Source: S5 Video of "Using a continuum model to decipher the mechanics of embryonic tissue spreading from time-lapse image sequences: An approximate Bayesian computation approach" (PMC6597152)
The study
The authors film pieces of animal cap ectoderm cut from Xenopus laevis embryos (about stage 10) on a fibronectin-coated substrate, and fit a 2D continuum model of tissue movement to the images.

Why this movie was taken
It tests the model on an explant not used for fitting. Test Explant D (initial area 2.23 mm²) is simulated with parameters estimated from another explant of similar size, Explant #17 (2.14 mm²). Left: brightfield stereoscope view from above; the pigmented surface of the epithelial layer is visible. Dark red curve, simulated tissue edge; pale yellow dots, edge found in the images. Right: map of the absolute difference between experimental and simulated density ratios (density at one time over density 25 min later), pale yellow for 0 to black for high. The boundary error (D) and density ratios error (P) are printed below. Images 5 min apart; clock 0 to 570 min. Scale bar 500 µm.

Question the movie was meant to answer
How do the simulated edge and density changes compare with those of the real explant over time, and where do they differ?

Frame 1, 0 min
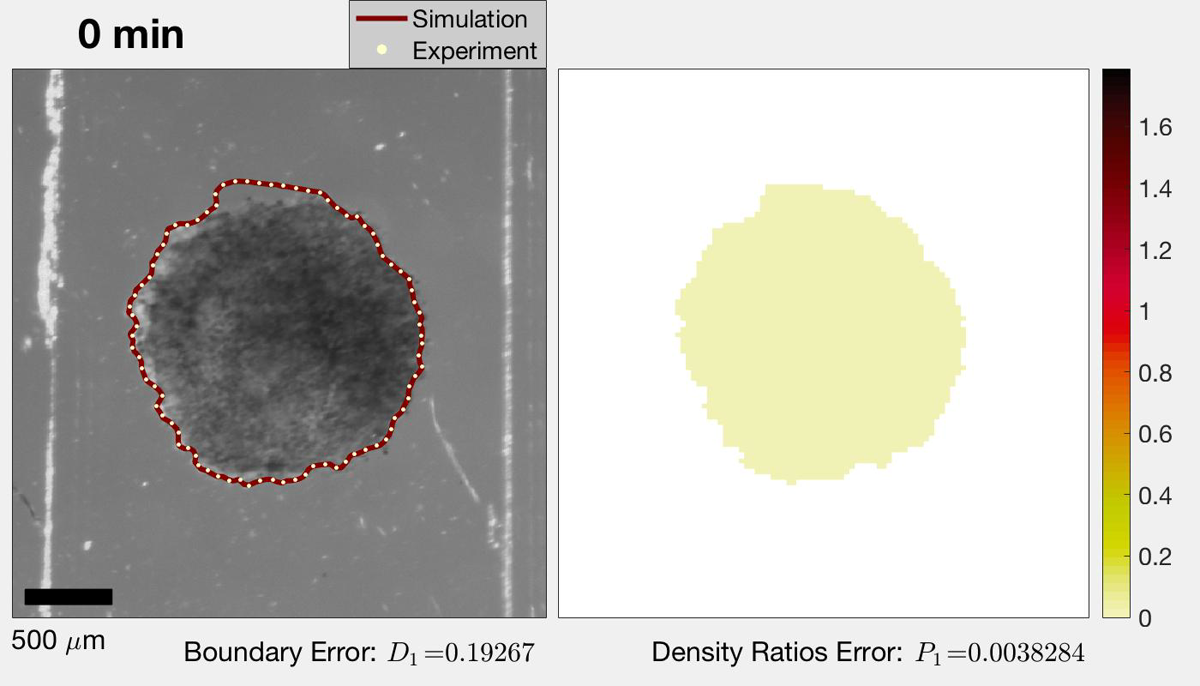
This explant is ectoderm cut from the animal cap of an early gastrula, a sheet that in the embryo thins and expands by epiboly to cover the outside. Its upper layer is a tightly connected pigmented epithelium over looser deep cells; in other work the deep cells intercalate into fewer layers, which drives most of the expansion, while the epithelial cells flatten (PMC4865533). Animal cap cells adhere to fibronectin, but in other work their spreading and migration on it follow activin treatment (PMC2871791), so thinning throughout the sheet may matter here as much as pulling at the margin. Cell-cell adhesion carries tension across the sheet, and elasticity and substrate adhesion resist spreading. The experiment asks whether mechanical parameters estimated from another explant of similar size predict how this one spreads and how its density changes.

The tissue is now compact and nearly circular, about 1.7 mm across, with dense pigment over most of its surface, so the epithelium has not yet been stretched. Its margin is irregular, probably from cutting and first attachment. A paler fringe, clearest on one flank and at the top, lies outside the pigment; it is probably deep cells or thin tissue reaching past the epithelium. The simulated and measured edges coincide because the model starts from this shape, so the edge agreement is not yet a test. The density error, 0.0038, is different: it already compares the change over the next 25 min, and its small value shows how little density changes in that time.

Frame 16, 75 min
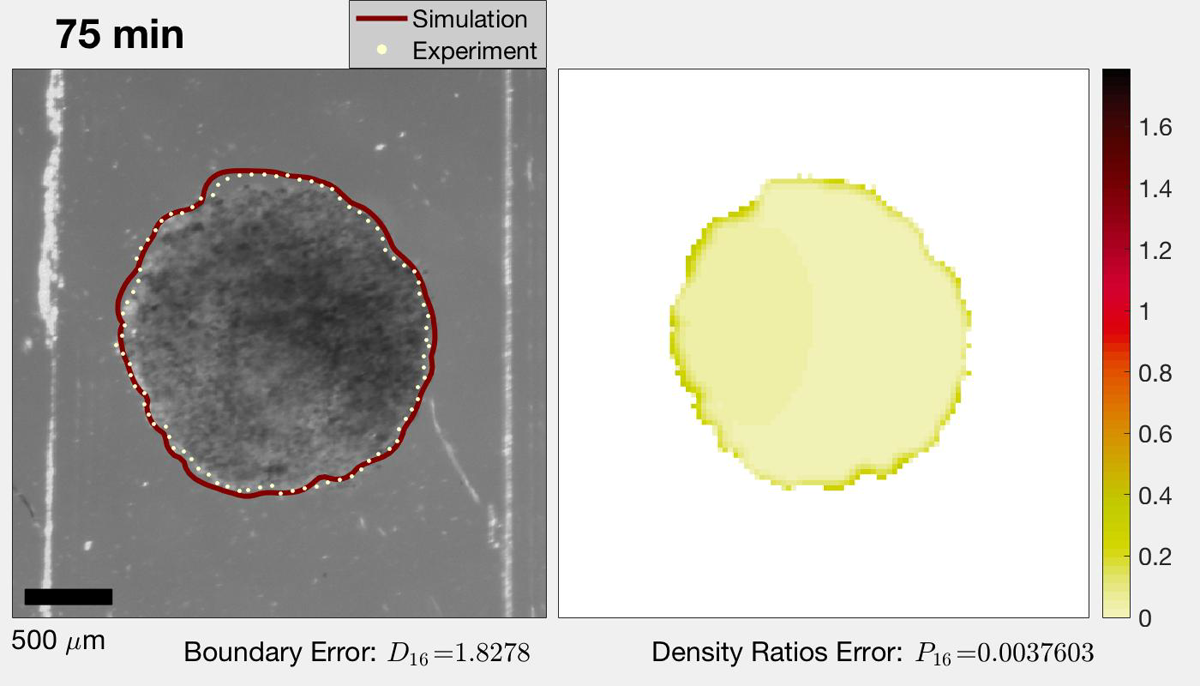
The ectoderm spreads from the first minutes and without a visible lag: the sheet widens by about 0.1 mm in 75 min, and its cut margin becomes smoother. Pigmented cells well inside the margin already move apart, stretching the sheet's area by roughly 8-9% per hour in all directions, so the whole tissue is thinning and not just its edge. Pigmented epithelium also advances toward the upper edge and narrows the pale fringe there, so the upper layer is drawn outward faster than the margin itself. Deep-cell intercalation, epithelial flattening and marginal traction could each contribute; none is resolved here.

The model expands too eagerly at first. Most of its boundary error appears within 10 min, when the simulated edge springs outward by 20-25 µm; the error then rises to about 2.1 at 65 min before easing to 1.8 as the tissue closes part of the gap. A simulation that applies full edge force to a relaxed sheet from the start would behave this way.

Density mismatch is concentrated at the rim, where spreading strains and edge misfit both act. The interior agrees well, though density has had little time to change; the faint oval on one side is a single step of the map's scale.

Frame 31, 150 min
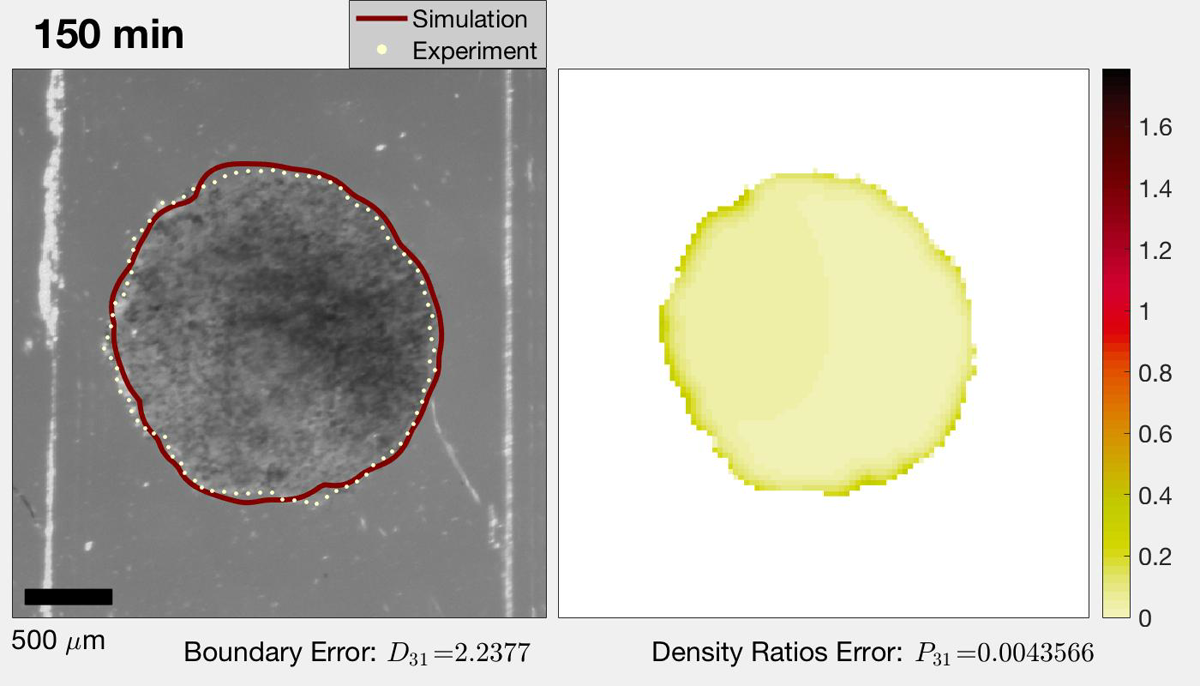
The ectoderm is now spreading unevenly, and its interior expands more slowly, at about 6-7% of area per hour compared with 8-9% before. It widens by about another 0.1 mm, and cells on the paler flank and along parts of the lower margin have moved past the simulated edge, while the upper margin and the darker flank still lag. The earlier picture of a model that simply runs ahead no longer holds: the misfit now has both signs. Boundary error rises unsteadily to about 2.2, mostly by 125 min, then levels off.

The bias runs through the sheet and not only its edge. Tissue inside the paler flank moves outward at roughly 0.4-0.7 µm/min, while tissue inside the pigmented flank slows to 0.1-0.2 µm/min. This probably reflects local differences in thickness, deep-cell exposure or adhesion, which a model with uniform parameters would miss. The real margin also fills the notch on its lower side, whereas the simulated edge keeps an indentation of about 50 µm there. Cell crawling into the gap, or tension along the margin, could do this.

Pigment remains densest toward the lagging flank, as it was earlier. Density error stays greatest at the rim; the faint interior patch shifts within minutes and is only one step of the scale, so it marks no real region of mismatch.

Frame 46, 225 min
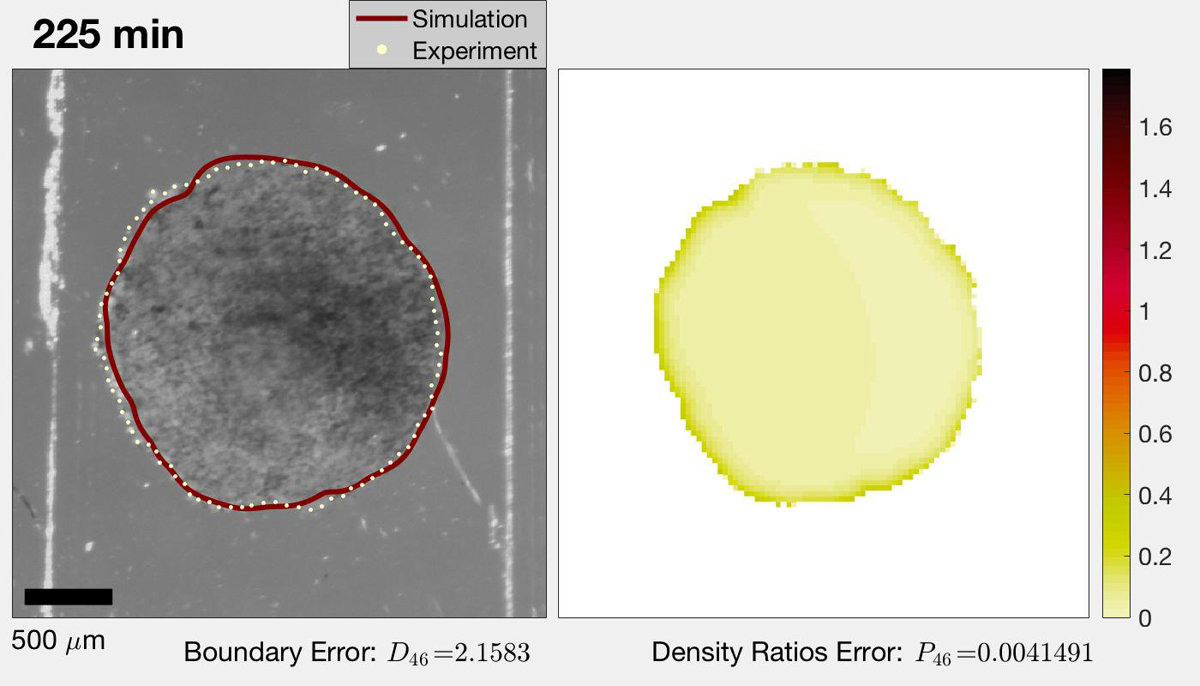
The ectoderm keeps spreading at a nearly steady pace, widening by a little under 0.1 mm, and the advance is still lopsided at the edge. The margin of the paler flank moves out by roughly 45-60 µm, that of the densely pigmented flank by about 35-50 µm, so the difference is modest. Inside the sheet, the middle of the pigmented flank is the slow part, at about 0.2 µm/min, while the paler side moves at 0.2-0.4 µm/min and the upper shoulder at about 0.3-0.4 µm/min. The slow flank may be thicker or better anchored. The sheet also drifts toward the paler side by only several µm, too little to explain its lead.

The simulated tissue expands by a similar amount, so the estimated parameters now capture the overall rate better than the pattern. Boundary error stays near 2.1 to 2.3 because misfits of both signs persist: the upper margin gains on the model, while the paler flank's lead and the pigmented flank's lag grow slightly.

Pigment remains continuous, with no visible tear, consistent with intact epithelial adhesion. The faint interior density mismatch now reaches toward the slower flank but stays very small, and total density error falls slightly; the rim still dominates.

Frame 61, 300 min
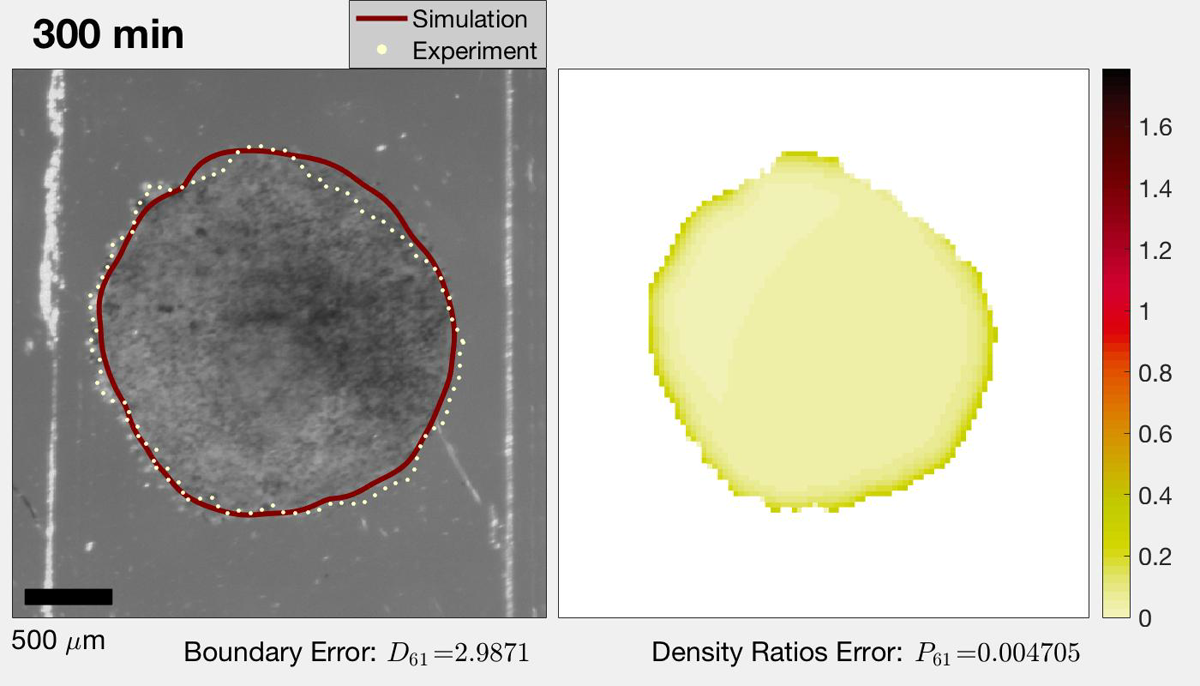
The edge spreads steadily until 295 min, with boundary error near 2.2-2.4, but the tissue behind it is speeding up. Pigmented flank tissue, the slowest part so far, doubles its outward speed from about 0.2 to 0.4 µm/min, and the interior's area expansion rises from about 6-7% to 8% per hour. The tissue is therefore not in a fixed balance: resistance in the dense flank is giving way, or its cells gain traction, or intercalation there is catching up.

Between 295 and 300 min the measured outline changes abruptly and error reaches 2.99. On the lower pigmented flank it jumps to as much as about 60 µm beyond the simulation. In the same step it falls roughly 100 µm inside the simulation at the upper shoulder, and retreats by about 50 µm along the lower part of the paler flank. Moving 60-90 µm out or in within 5 min is far beyond this tissue, whose pigment moves only a few µm, and tissue texture at the shoulder still reaches the simulated edge. The detection has changed, probably helped by a simultaneous drop in illumination; the margin has neither slipped nor retracted.

Density error rises only to 0.0047 and stays concentrated at the rim, so the interior shows no comparable abrupt thinning.

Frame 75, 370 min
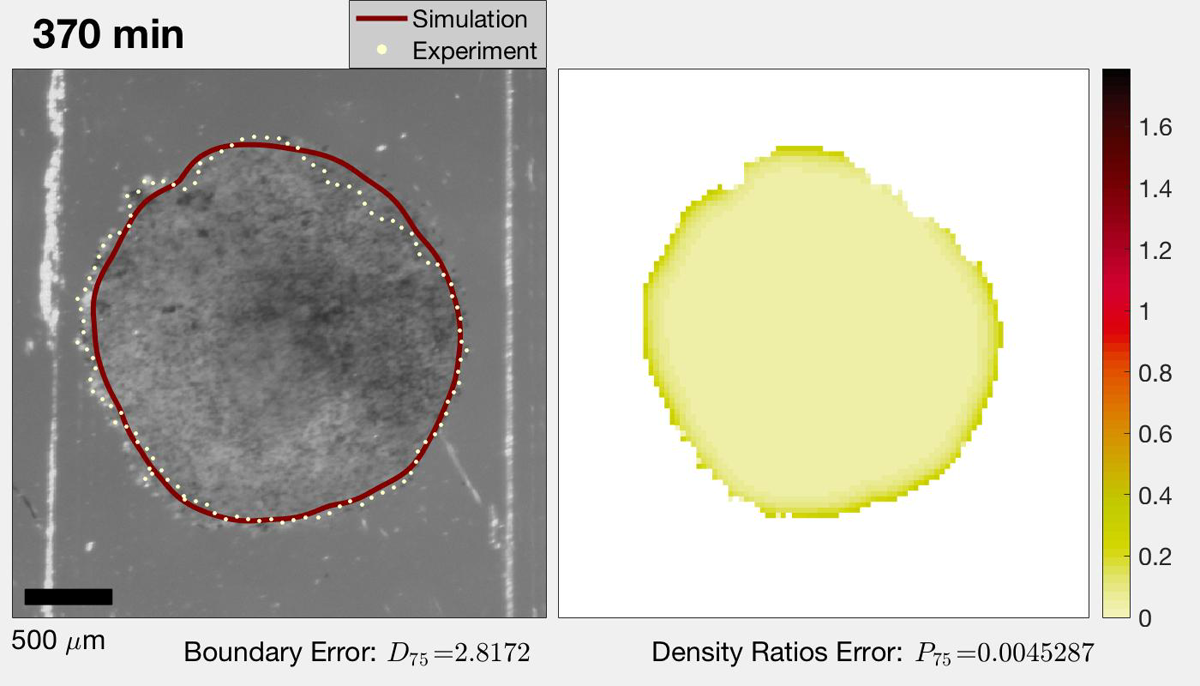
The ectoderm now expands faster, and the densely pigmented flank has joined in. Tissue inside that flank moves outward at about 0.5 µm/min, roughly 35 µm over the interval and more than twice its speed around 200 min, so it now matches or slightly exceeds the paler flank's 0.4-0.5 µm/min. The sheet's interior stretches at about 10% of area per hour. The paler flank still leads the model by about 50 µm, no more than it did at 290 min, while the topmost margin also passes the model. The earlier one-sided bias in movement is therefore fading, as the dense side thins or gains traction.

The apparent surge on the lower pigmented flank peaks at 305 min, falls back within 10 min and ends near the simulated edge by 370 min, far too fast a swing for this tissue. Unstable edge detection explains it and much of the boundary error's swing between 2.8 and 3.4. The inward-set upper shoulder is also a detection failure: speckled thin tissue there now reaches well past both the measured and the simulated edges.

Pigment stays continuous and looks more diffuse, consistent with gradual stretching. Density error is essentially unchanged near 0.0045, still highest at the rim.

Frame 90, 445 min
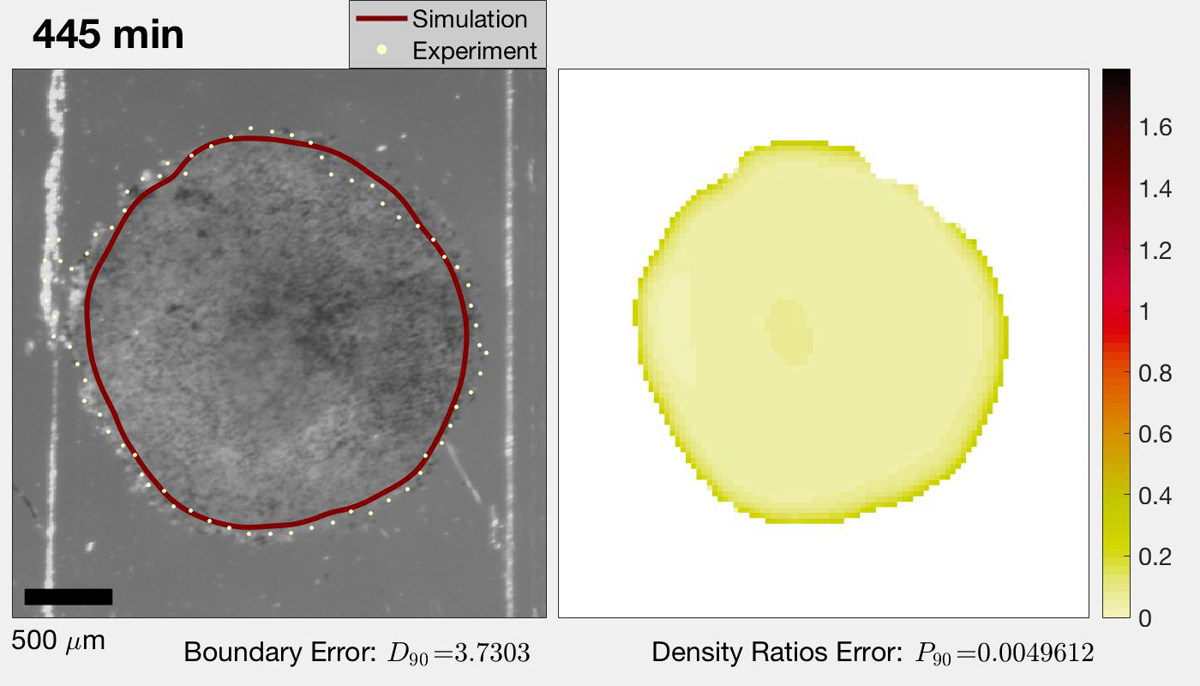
The ectoderm now outruns the model on all sides where its visible edge can be followed, so the misfit has become one of overall extent as well as shape. The interior stretches at about 10-11% of area per hour, its fastest so far, while the simulated edge keeps its slow pace and gains only about 40 µm in 75 min. The densely pigmented flank, formerly the laggard, moves at about 0.6 µm/min inside, and its measured edge goes from near the model to 70-90 µm beyond it. The upper shoulder is measured inside the simulation, but its thin speckled tissue visibly extends roughly 100 µm beyond it. Boundary error rises unevenly, from 2.8 to 3.6 at 410 min and 3.7 at 445 min, partly because the detected edge on the paler flank jumps out to the scratch from 385 min.

A thin, sparse fringe now lies outside the densely pigmented sheet around much of the margin. It may be deep cells that have spread ahead of the epithelium, or a thinned rim of both layers. On the paler flank the lead is less certain, since loose clumps and the scratch catch the detected edge.

Pigment stays continuous without tearing, so the epithelium still holds together as it is stretched. Density error rises to about 0.005, still highest at the rim; the small central patch comes and goes.

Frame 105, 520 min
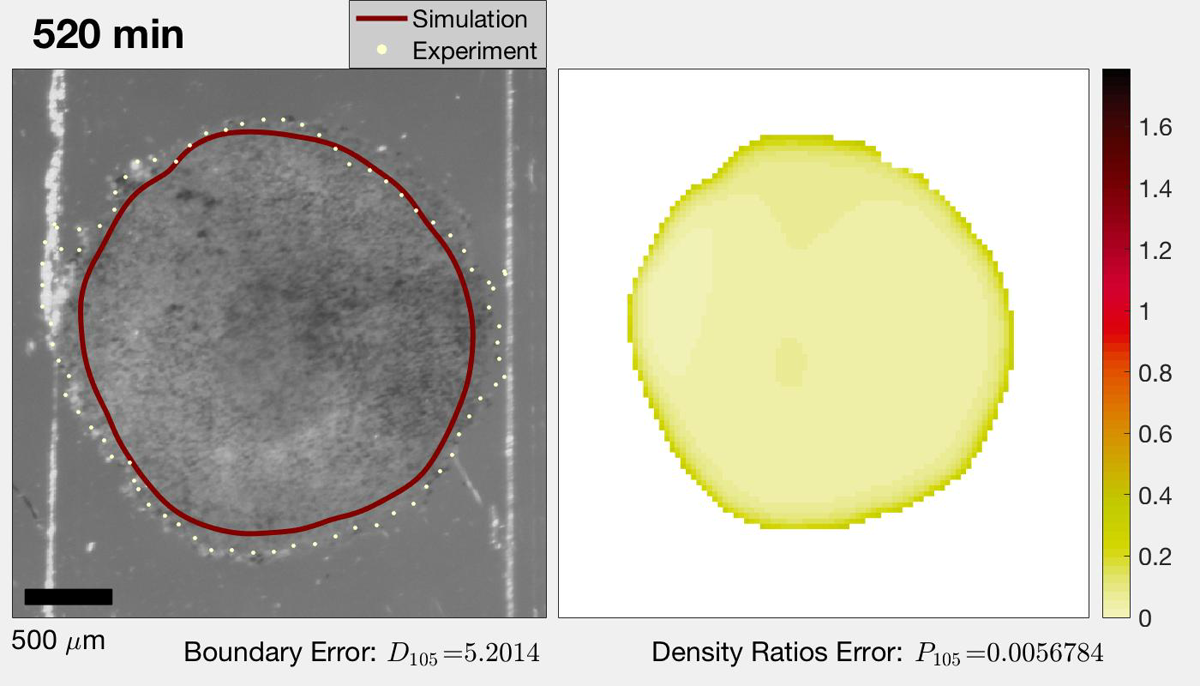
The ectoderm keeps the faster pace it had already reached, without a further clear speed-up. Its interior stretches at about 9-10% of area per hour, similar to or slightly below the previous interval. The lower edge advances about 100 µm in 75 min, only a little more than it gained in the previous 75 min, against roughly 40 µm for the simulation. The thin fringe leads the model on every side that can be followed, by about 110-200 µm, including the upper shoulder, where the measured points still run well inside visible tissue. The tissue's sustained advance could come from stronger traction, continued intercalation or lower resistance in the thinned sheet; fixed, uniform parameters fitted to another explant do not reproduce it.

Boundary error climbs from 3.7 to 4.3 by 495 min, dips to 3.8, then jumps to 5.2 by 510 min. The dip and jump are faster than the tissue moves, so they probably reflect detection losing and regaining the thin fringe, while the scratches and debris cloud the leads on both flanks.

The central pigment grows paler and more diffuse without tearing, consistent with an intact epithelium being stretched. Density error rises only to 0.0057, still highest at the rim. However, the map is limited to where measured and simulated tissue overlap, so it leaves the leading fringe unscored.

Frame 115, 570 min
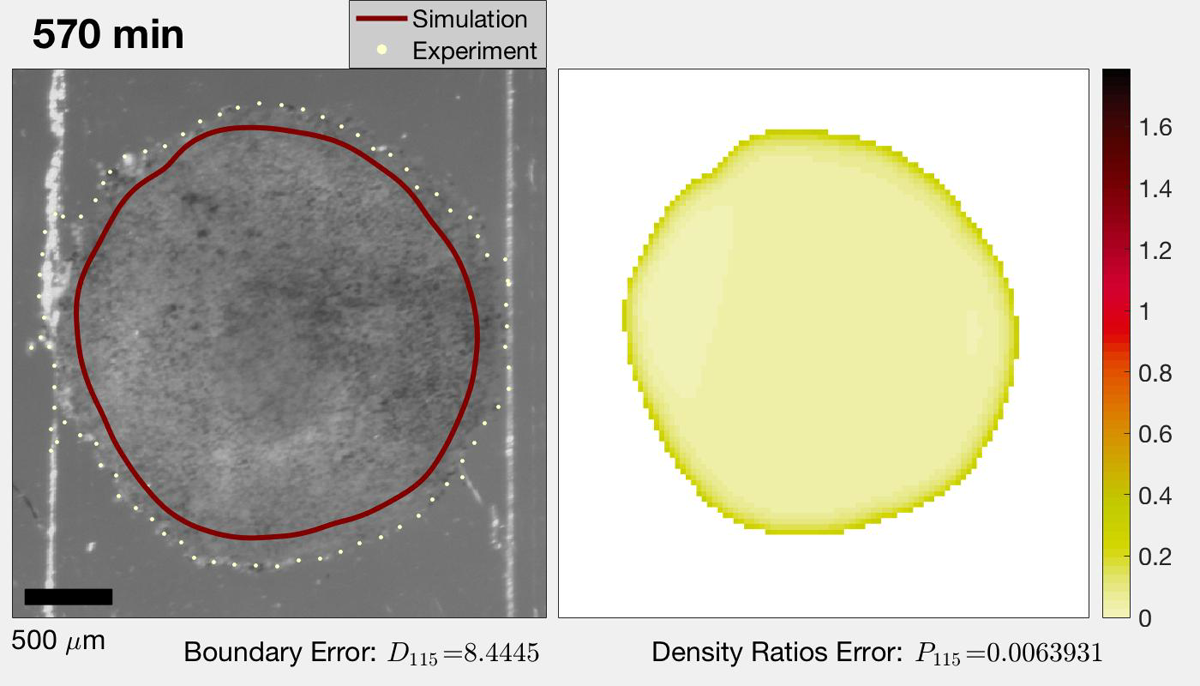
The ectoderm is still spreading at its established pace, and its measured margin now leads the model nearly everywhere. At the top and bottom, clear of the main scratches, the visible fringe advances roughly 60 µm in 50 min, while the measured edge gains about 90 µm because detection is also catching up with thin tissue. The simulation gains about 25 µm, the same slow rate it has kept since its first hour, so the measured edge leads by about 140-160 µm. The model does not slow down; it fails to follow the tissue's faster phase. Sustained marginal traction, continued intercalation, or weaker resistance in the thinned sheet could explain that phase.

Boundary error climbs from 5.2 to 7.4 in the first 15 min, then peaks at 8.6 by 560-565 min and eases to 8.4. Much of the early rise comes when the measured edge at the upper shoulder jumps outward to tissue that was already visible there. On both flanks the detected edge now partly follows the scratches, making those leads unreliable.

Pigment remains continuous, consistent with intact adhesion, and interior stretching continues at about 9-10% of area per hour. Density error ends at only 0.0064, concentrated at the simulated rim, with the outer fringe unscored.

